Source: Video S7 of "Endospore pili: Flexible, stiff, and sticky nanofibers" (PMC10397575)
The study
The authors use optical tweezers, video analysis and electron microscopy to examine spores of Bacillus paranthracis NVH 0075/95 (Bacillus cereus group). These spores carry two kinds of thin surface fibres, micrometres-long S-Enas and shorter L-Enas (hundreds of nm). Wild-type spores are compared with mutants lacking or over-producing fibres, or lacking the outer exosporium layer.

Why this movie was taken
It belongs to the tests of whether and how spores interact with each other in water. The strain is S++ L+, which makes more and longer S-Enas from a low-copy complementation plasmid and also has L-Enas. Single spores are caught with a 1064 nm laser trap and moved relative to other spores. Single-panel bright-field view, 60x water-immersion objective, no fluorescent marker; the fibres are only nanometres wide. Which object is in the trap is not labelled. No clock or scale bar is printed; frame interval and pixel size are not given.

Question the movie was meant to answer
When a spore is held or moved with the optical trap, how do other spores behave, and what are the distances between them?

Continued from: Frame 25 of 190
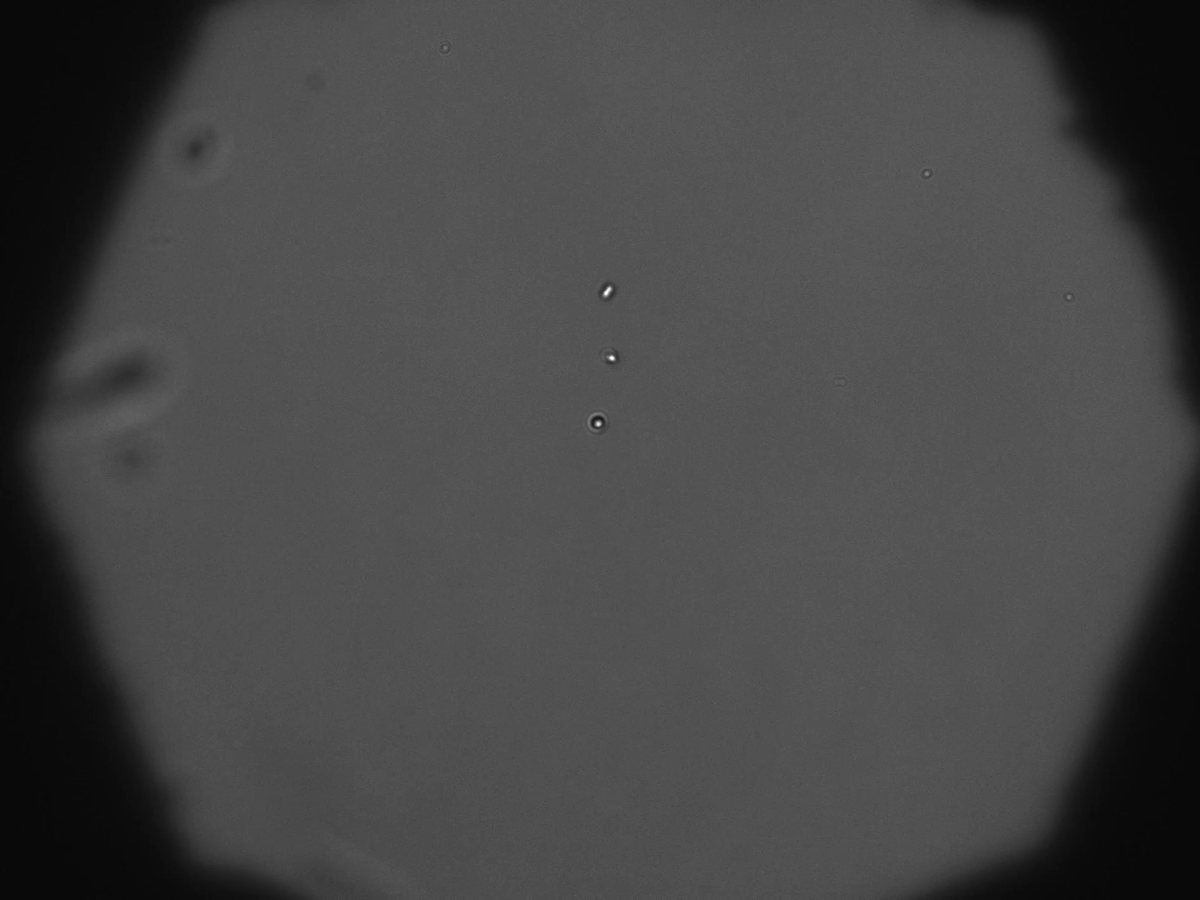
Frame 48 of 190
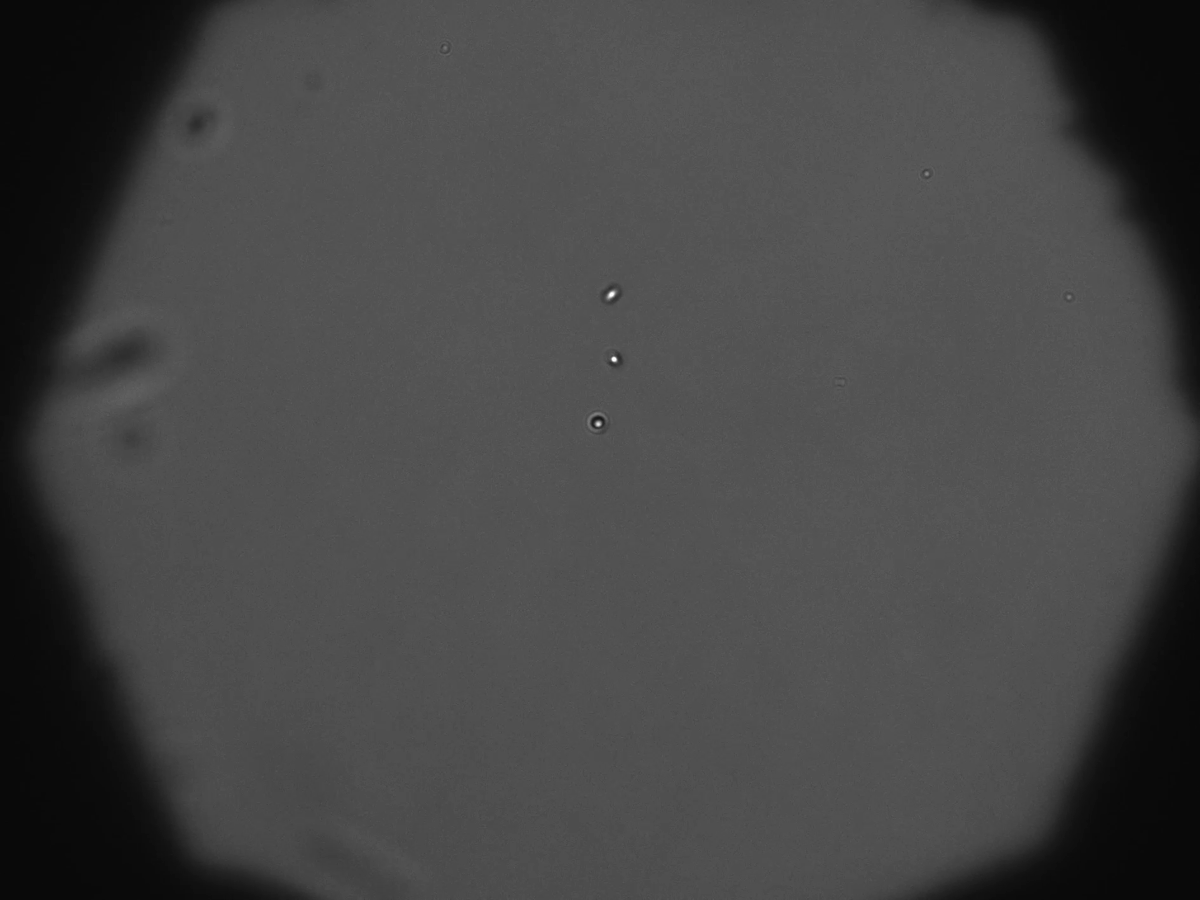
The tethered row relaxes further while the relative flow is off, then is pulled out again when the flow returns, so its links shorten and extend reversibly without losing either companion. While background objects are almost still, both companions creep toward the held spore until about frame 41, when the row is about 6% shorter than at the start of this interval. Over frames 41–44 the background moves off again in its original direction, covering about a third of a neighbour gap by the end, and both companions move outward and recover most of that lost distance. The held spore stays in place throughout.

This timing supports drag as the load that sets the row's length, with the links holding a reserve of bend or slack. Bent S-Enas, hinged attachments or thermal folding of a loosened link could supply it. The first gap again changes more than the second, which fits a serial chain but does not prove one. The far spore drifts slightly sideways, turns away from the row and takes on a fatter, less elongated bright core, as if it also tips in depth. Freer pivoting at low tension would allow this.

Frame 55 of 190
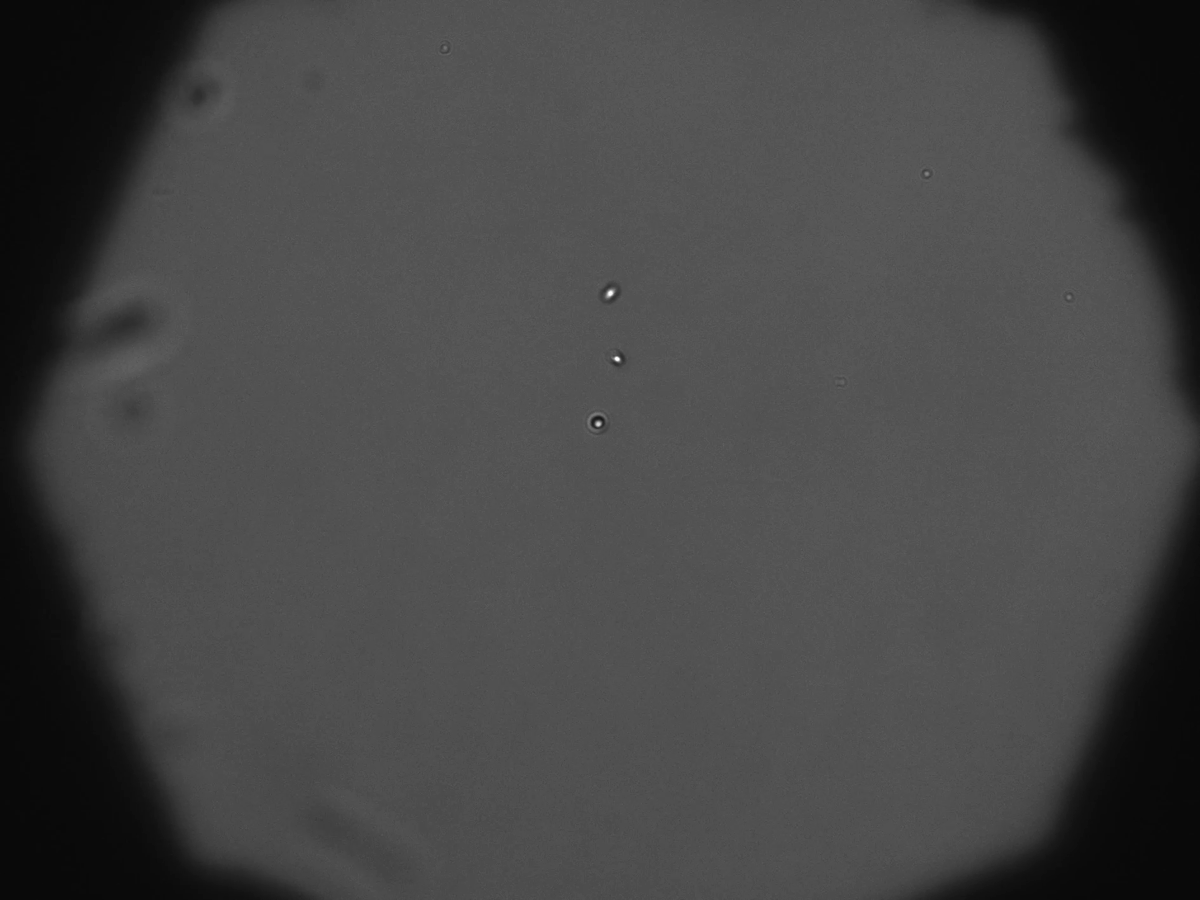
The tethered row is again carrying drag, but its middle spore now swings sideways instead of being pulled straight. Background objects advance evenly by about 0.4 of a neighbour gap, only about a fifth of their average pace per frame before the pause, so if frame timing is comparable the pull straightening the row is weaker. The held spore stays put and the far spore's distance from it barely changes. Over the same period the middle spore drifts gradually farther from the line joining the other two, adding to the kink that began to widen when the flow stopped, with little change in its distance from either neighbour.

In a simple chain with freely turning links, drag on the far spore should pull the middle one toward that line. The growing kink therefore weakens the serial-chain preference, though less so under this gentler flow. It leaves room for a separate fibre from the held spore to the far one, with the middle spore on its own pivoting tether. Off-centre attachments could do the same if the middle spore is rotating, as its changed bright spot hints. The shift is only a fraction of a spore length, so Brownian wandering also remains possible.

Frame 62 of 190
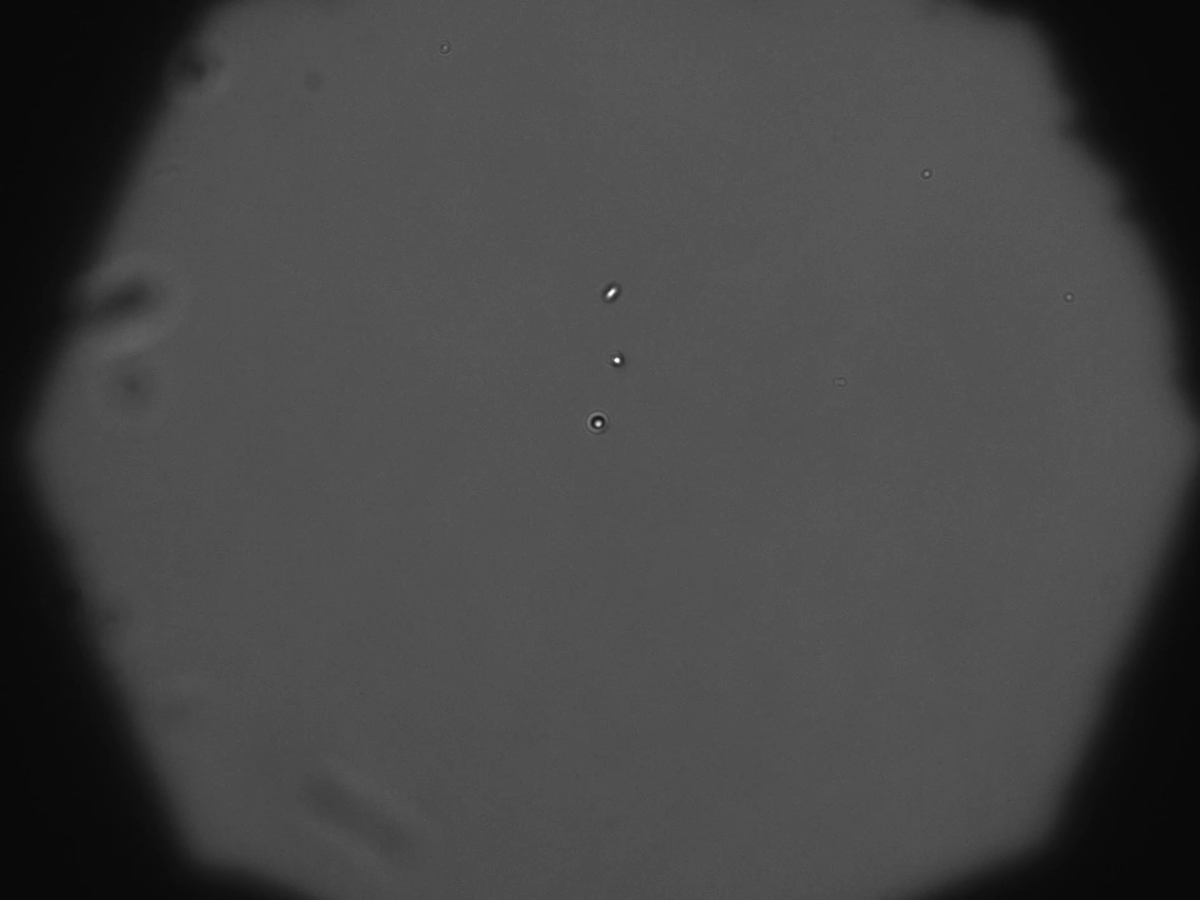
The tethered row keeps its overall length and its kink: the middle spore has nearly stopped swinging outward, and drag does not pull it back into line. Background objects advance evenly by roughly 0.4 of a neighbour gap in the same direction, while the held spore stays put and the far spore keeps its distance from it. Between frames 57 and 58 the middle spore shifts slightly toward the held spore and stays there, so the first gap shortens and the second lengthens by about 3–4% each. A middle spore that can slide or tip between two fixed distances would suit separate fibres, or a small rotation about off-centre attachments.

A free spore this small would normally wander in Brownian motion or be carried off, so both companions are probably held near their positions by their tethers. Because the offset persists, a brief thermal excursion is now a less likely cause. A separate fibre to the far spore, off-centre attachments on the middle one, or a bent fibre linkage that acts less like a free hinge could maintain it.

The middle spore's image becomes rounder while the far spore's bright core becomes narrower and more elongated, so both have probably tipped about their attachments, although slight changes in depth could contribute.

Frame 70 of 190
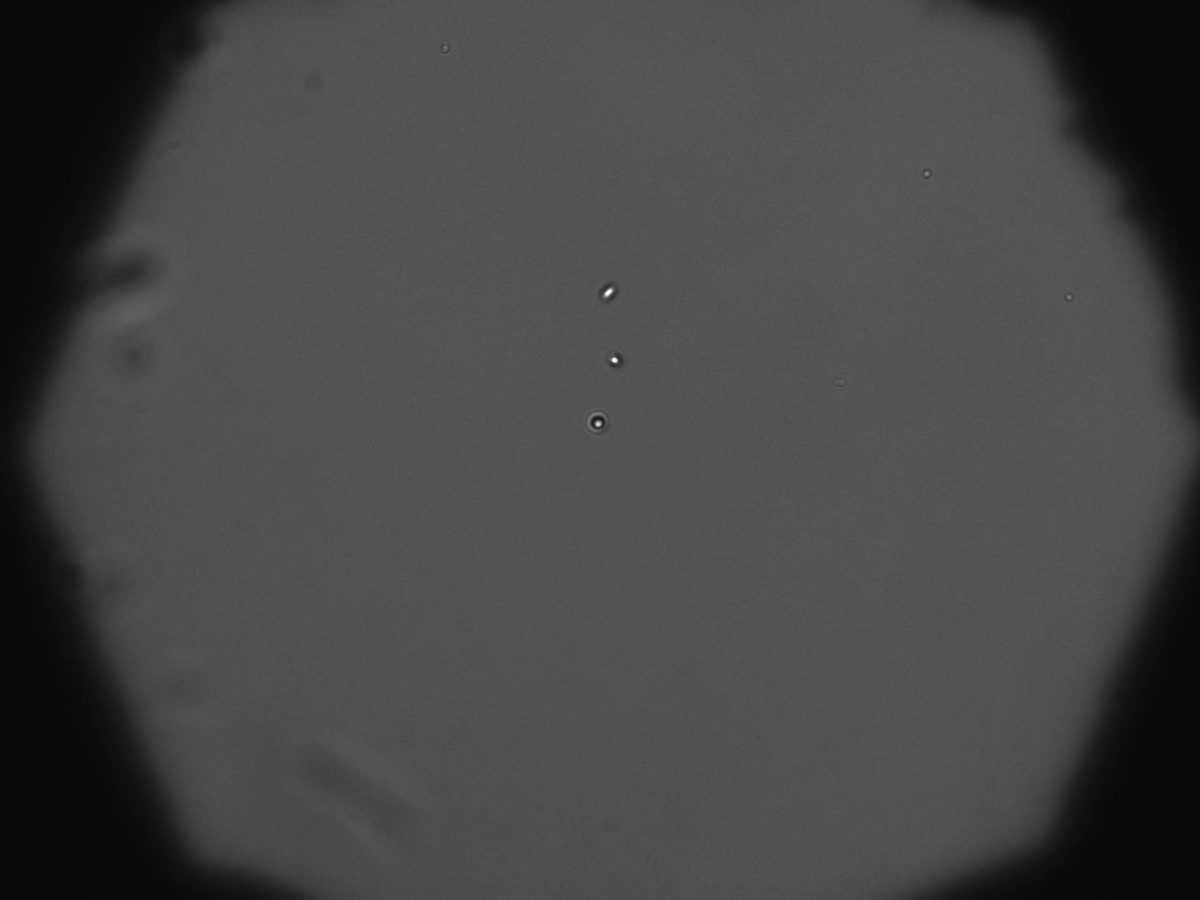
The tethered row stays taut under continuing drag, and its two companions now pivot together slightly back toward the flow line. Background objects advance by about 0.4 of a neighbour gap, fairly evenly, while the held spore does not move and both gaps keep their length within resolution. Late in the interval the middle and far spores shift sideways in the same direction by a similar, very small amount, a fraction of a spore width.

A rigid row turning about the held spore would move the far spore about twice as far as the middle one. Equal shifts would instead suit a serial chain in which the first link swings and carries the next pair with it, but the movement is too close to the resolution limit, and to Brownian wandering, to decide. The kink survives almost unchanged, so an off-centre attachment or bent fibre still fits. The links hold distance better than angle.

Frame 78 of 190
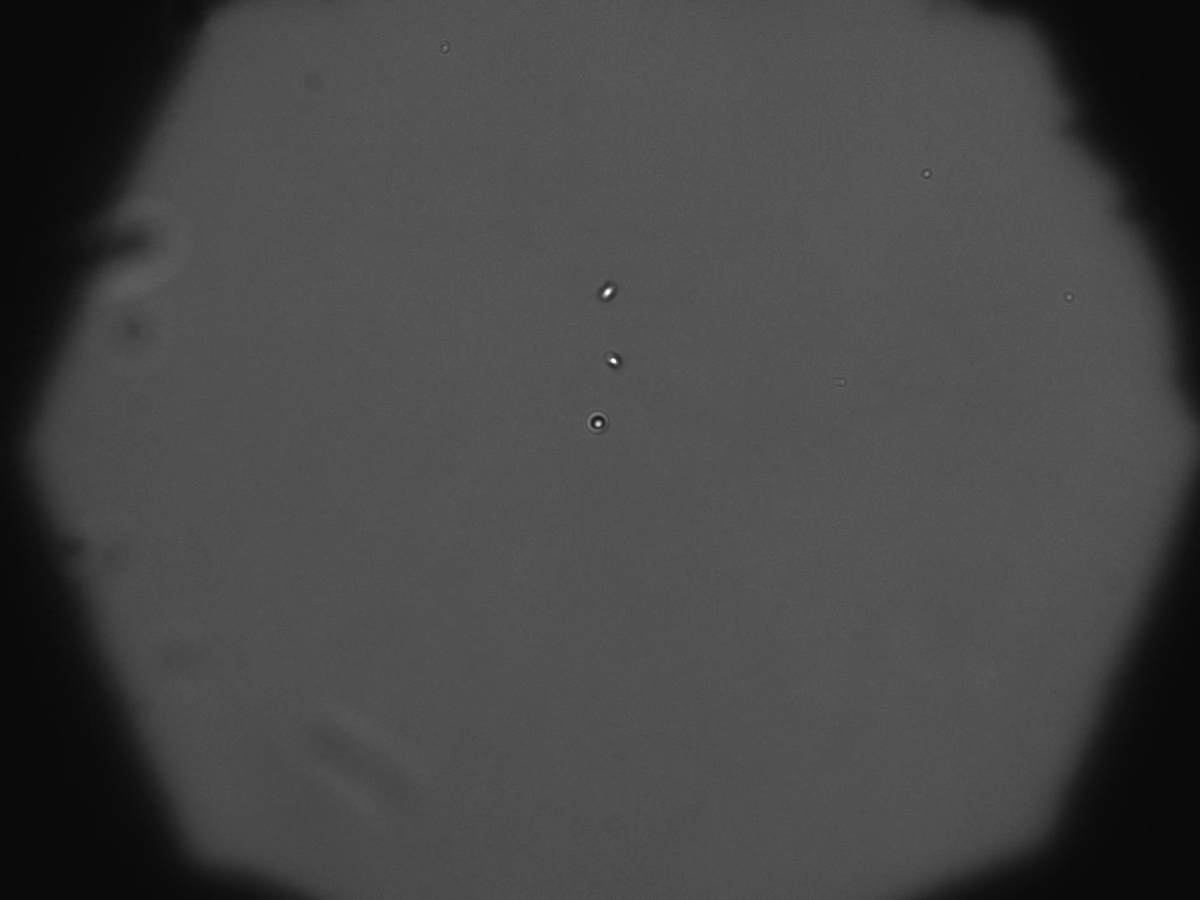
The tethered row keeps its shape under continuing drag, so its links are holding both companions at nearly fixed distances without visible slip. Background objects advance fairly evenly by another 0.4 of a neighbour gap, while the held spore stays put and both gaps and the kink are unchanged within resolution. Since the flow resumed, the background has moved more than one and a half neighbour gaps without carrying either companion away. This supports a durable attachment rather than a brief encounter. Any further sideways shift of the companions is too small to decide between a serial chain and separate fibres.

The middle spore, which had looked rounder, now shows a slightly elongated bright spot again, tilted differently from the far spore's. It is probably rocking about its attachment while the tether fixes its distance. The held spore looks the same, so a focus change across the whole field is less likely, though the middle spore could have shifted slightly in depth.

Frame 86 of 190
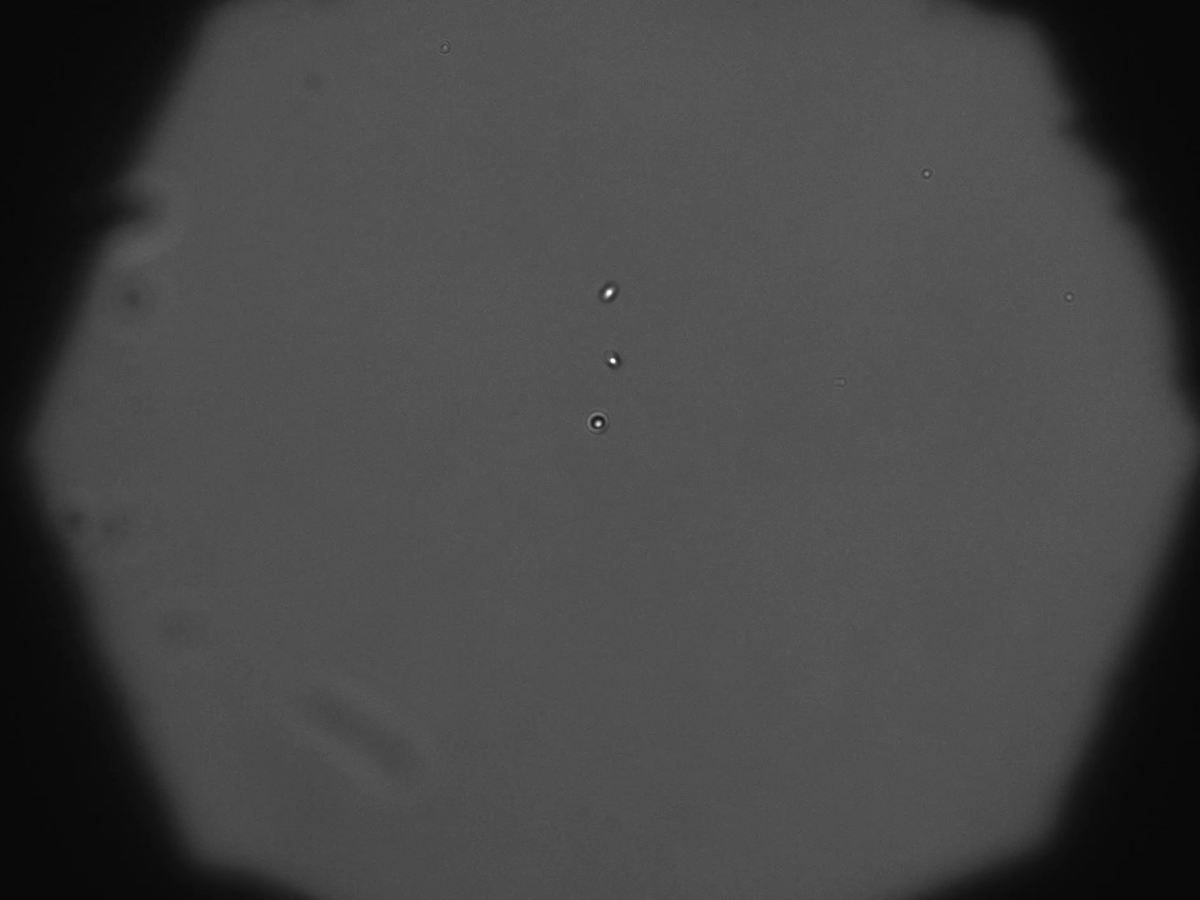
The tethered row stays in balance with the drag, and its links neither slip nor visibly lengthen. Background objects advance by about half a neighbour gap, while the held spore stays put and both companions keep their distances and the kink to within what the image resolves. With the flow roughly as before, unchanged gaps fit the idea that the load sets the row's length. They also argue against slow creep in the fibres or their attachments, at least over this short time.

The middle spore's bright spot becomes more compact and rounder again, and the far spore's bright core also becomes somewhat fatter and less elongated, though it keeps its tilt. Both have changed appearance back and forth more than once without leaving their places, while the trapped spore looks the same throughout. Both are therefore probably rocking about their attachments, driven by thermal motion, rather than turning steadily under drag. A slight change in depth remains possible. Nothing here separates a serial chain from separate fibres.

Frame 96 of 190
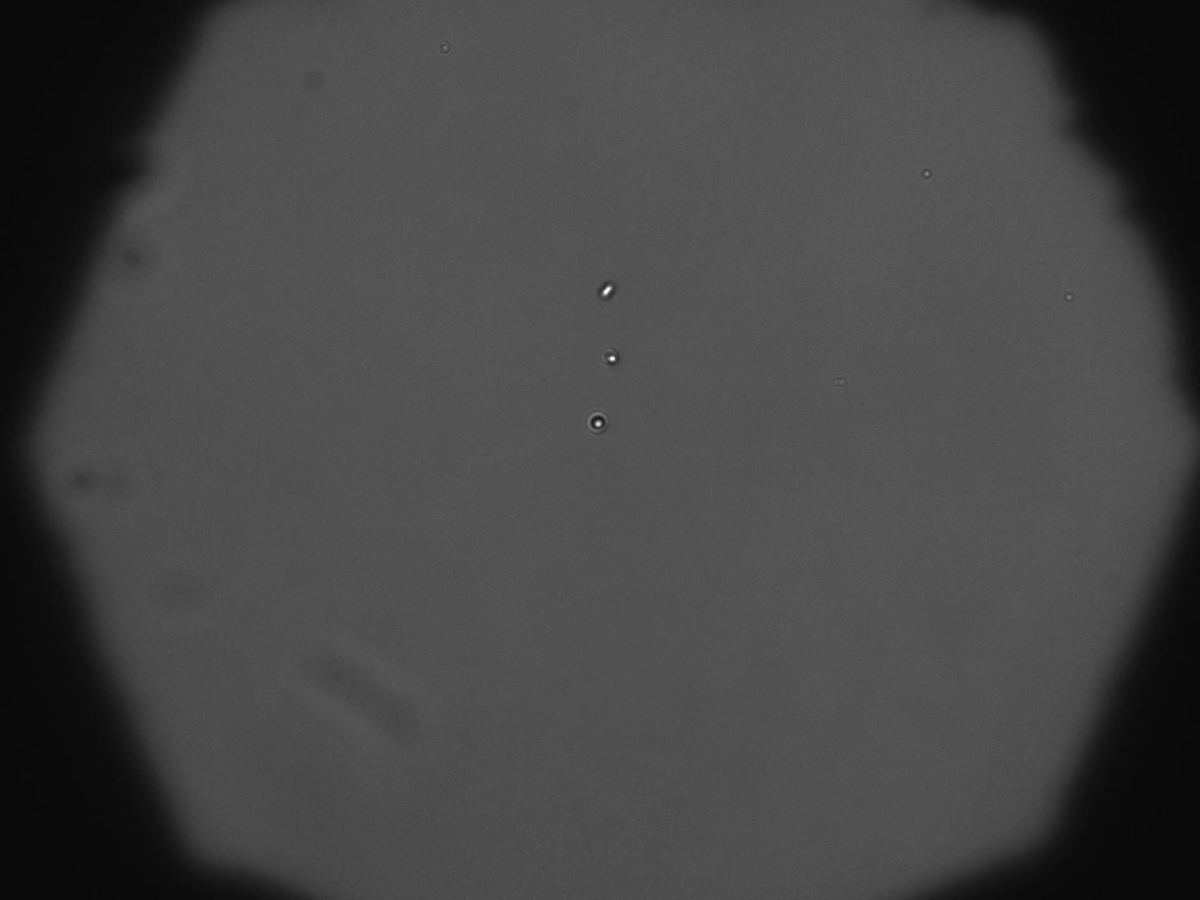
The tethered row still holds against steady drag, but its first link gives up a little more slack. Background objects advance fairly evenly by about 0.6 of a neighbour gap, roughly the same pace per frame as before, while the held spore stays put. Both companions edge very slightly downstream and sideways toward the flow line. The held-to-middle gap lengthens by about 3% and the whole row by 1–2%, a few times the frame-to-frame jitter, while the middle-to-far gap does not grow measurably.

At the end the middle spore's image opens again into a dim outline with the bright spot to one side, so it has tipped or shifted in depth. That could account for part of its own apparent shift, but not easily for the far spore's. An uneven response with no clear rise in drag suggests that a bent S-Ena or its attachment is straightening slightly. A larger change in the link nearest the trap would suit a serial chain, but weakly, because the kink persists. The earlier argument against slow creep is therefore less secure, though neither companion is coming loose.

